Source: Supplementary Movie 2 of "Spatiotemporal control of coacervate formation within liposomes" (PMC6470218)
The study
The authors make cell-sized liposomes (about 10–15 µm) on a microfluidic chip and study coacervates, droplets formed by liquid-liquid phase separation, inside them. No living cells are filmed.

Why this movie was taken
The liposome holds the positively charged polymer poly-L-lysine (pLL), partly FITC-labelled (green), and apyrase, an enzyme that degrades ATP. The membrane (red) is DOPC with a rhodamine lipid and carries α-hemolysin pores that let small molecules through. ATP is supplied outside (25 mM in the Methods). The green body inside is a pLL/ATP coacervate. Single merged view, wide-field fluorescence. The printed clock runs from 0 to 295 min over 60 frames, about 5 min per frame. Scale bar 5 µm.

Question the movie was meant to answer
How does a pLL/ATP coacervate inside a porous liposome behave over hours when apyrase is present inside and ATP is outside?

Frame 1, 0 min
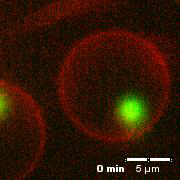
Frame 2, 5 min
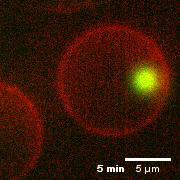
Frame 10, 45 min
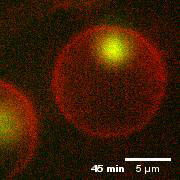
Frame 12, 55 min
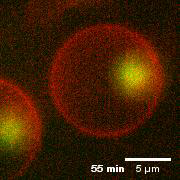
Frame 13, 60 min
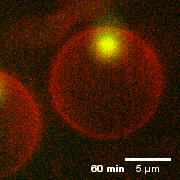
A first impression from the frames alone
The whole liposome may be tumbling with a stuck droplet, instead of a loosely held droplet sliding inside a still vesicle. The droplet moves around the vesicle in irregular steps of up to about 6 µm per 5 min, always away from the middle, and keeps memory of its place for about 8 min (notes). The notes read this as sliding contact. Rotational Brownian motion offers another reading: a 6 µm radius sphere in water has a rotational diffusion coefficient near 8e-4 rad²/s. It loses its orientation in about 10 min and would carry a wall-bound droplet roughly 3 µm per axis in 5 min. Both values are close to what is seen. A uniformly labelled membrane hides rotation, so firm adhesion cannot be excluded and the droplet could even report vesicle rotation. Drag from the chip floor would slow tumbling, and the gap near the poles does not fit free tumbling, so this is an open alternative.

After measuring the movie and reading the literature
Droplet probably moves inside a parked vesicle
In one artificial cell filmed for five hours a droplet wanders near the wall; thermal turning of the whole cell looks too slow to explain this in the glycerol buffer used, and the cell itself hardly moves, so a tumbling cell with a stuck droplet is not supported, although no mark on this membrane lets anyone rule out some turning.

The decisive test is missing: the main vesicle has no membrane mark, so whether it turns cannot be seen. What can be judged is whether turning is fast enough, and what happens in the sister movies.

The motion itself is confirmed in one vesicle, 60 of 60 frames. The droplet steps a median of 2.1 and at most 6.1 µm per 5 min, stays 2.7-4.3 µm off centre and remembers its direction for about 8 min, partly through a preference for one side.

The first reader's rate argument used water. The buffer contains 15% glycerol; at an assumed 1.6 cP the vesicle needs 15.7 min to lose orientation, before floor drag. Unrestricted wandering over the sphere, by either mechanism, would visit the pole (avoidance probability at most 0.0055). So I simulated turning restricted to the observed band: at buffer viscosity it is too persistent (5-min cosine 0.82 against 0.66, 0 of 3000 runs as low). Pure vertical spin fails even in water (P=0.004). Restricted tumbling in pure water is not rejected (P=0.056).

The vesicle is also parked: its translation MSD stays at 0.25-0.31 µm² from 5 to 40 min, while a free one would move about 4 µm per axis. This makes free tumbling unlikely, but a tether could still allow spin.

In 2 of 3 other vesicle movies movement is not rigid. In MOESM2, another parked vesicle, droplets pass each other and fuse; the large droplet's mobility, 0.015-0.045 µm²/s, covers the 0.024 that fits the main movie. In MOESM6 the droplet moves 8.7-9.8 µm² per min against 2.9-4.5 for tumbling.

Evidence on the other side: one small MOESM2 droplet travelled with a red membrane spot, and its long-lag rate matches rotation in water; late MOESM2 mobility is close to the rotation equivalent; and simple sliding does not explain the pole gap or the one-sidedness (P=0.015).

The paper already states that the droplet diffuses inside without adhering, and its Figs 1, 2, 4 and Supplementary Fig. 5 show droplets at varied places and merging. Internal movement remains the ordinary explanation. Tumbling is unsupported, not formally excluded; the cause of the pole gap and one-sided bias is untested.

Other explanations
1. Free isotropic tumbling with a stuck droplet (about 4%). For: water-viscosity memory 9.8 min, near the observed 8. Against: pole gap P<=0.0055; no vesicle translation; memory 15.7 min at an assumed 1.6 cP before floor drag.
2. Restricted turning (rocking plus spin) with a docked droplet (about 15%). For: keeps the droplet off the poles; band-limited tumbling at water viscosity is compatible (P=0.056). Against: rejected at the assumed buffer viscosity; pure vertical spin rejected at both viscosities; floor drag would slow it further.
3. Convection, chip tilt, neighbour contact or a lipid/octanol lump giving the bias or some motion (about 5% as main driver; may coexist). For: one-sided azimuth. Against: none identified; untested.
4. Tracking or drift artefact (about 1%). Coordinates are relative to the fitted vesicle centre; jitter about 0.35 µm per axis against 2 µm steps.

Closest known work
PMC6470218 (source, opened): nearest. Same system; states free diffusion without adhesion; no rotation test. Left as new: only the measured slow memory, pole gap and one-sidedness of one droplet, cause unknown.
PMC12164530 (opened, selected passages): PLL/ATP coacervates in cell-mimicking vesicles; dextran-rich domains at the membrane restrict their diffusion. Same chemistry and restricted motion; differs in the segregating polymers; no vesicle rotation in passages read.
PMC9354246 (opened, selected passages): coacervates outside liposomes, non-wetting to engulfed. Same adhesion question; differs: outside, statics.
PMC6427369 (opening seen in search, not opened): Janus beads as rotation markers. Same principle; solid beads.

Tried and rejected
- Landmark search in the main movie: co-rotating correlation -0.10±0.07, lab frame -0.10±0.06. Injected 20-level spots (rim about 44) recovered at 0.375±0.062, 10-level only 0.096±0.071. No strong landmark exists; this does not show a still membrane.
- Raw rim correlation (lab 0.21, co-rotating 0.03) reflects static illumination.
- Red excess outside the main droplet (29±4.1) comes with green excess 49.8, so overlap may explain it; docking neither shown nor excluded.
- Against my reading: the docked MOESM2 droplet moved at 8.5e-4 rad²/s over 60-100 s, equal to the water rotation value, although faster (2.2e-3) at short lags with tracking noise. So that mark could be turning with its membrane.
- MOESM2 rigid-body test is weak: angular steps of big and docked droplets uncorrelated (-0.13), relative spread 28° against 17°, 19 frames.
- The late MOESM2 droplet slows to about 0.015 µm²/s, close to the rotation equivalent 0.011-0.017, so late MOESM2 alone does not discriminate.
- MOESM6 tracker may misplace blurred droplets, which inflates steps; thresholds 20 and 40 gave 9.8 (n=89) and 8.7 (n=31).
- First MOESM2 detector split the saturated droplet; replaced by profile fits. Red-spot peak picking outside the rim failed.

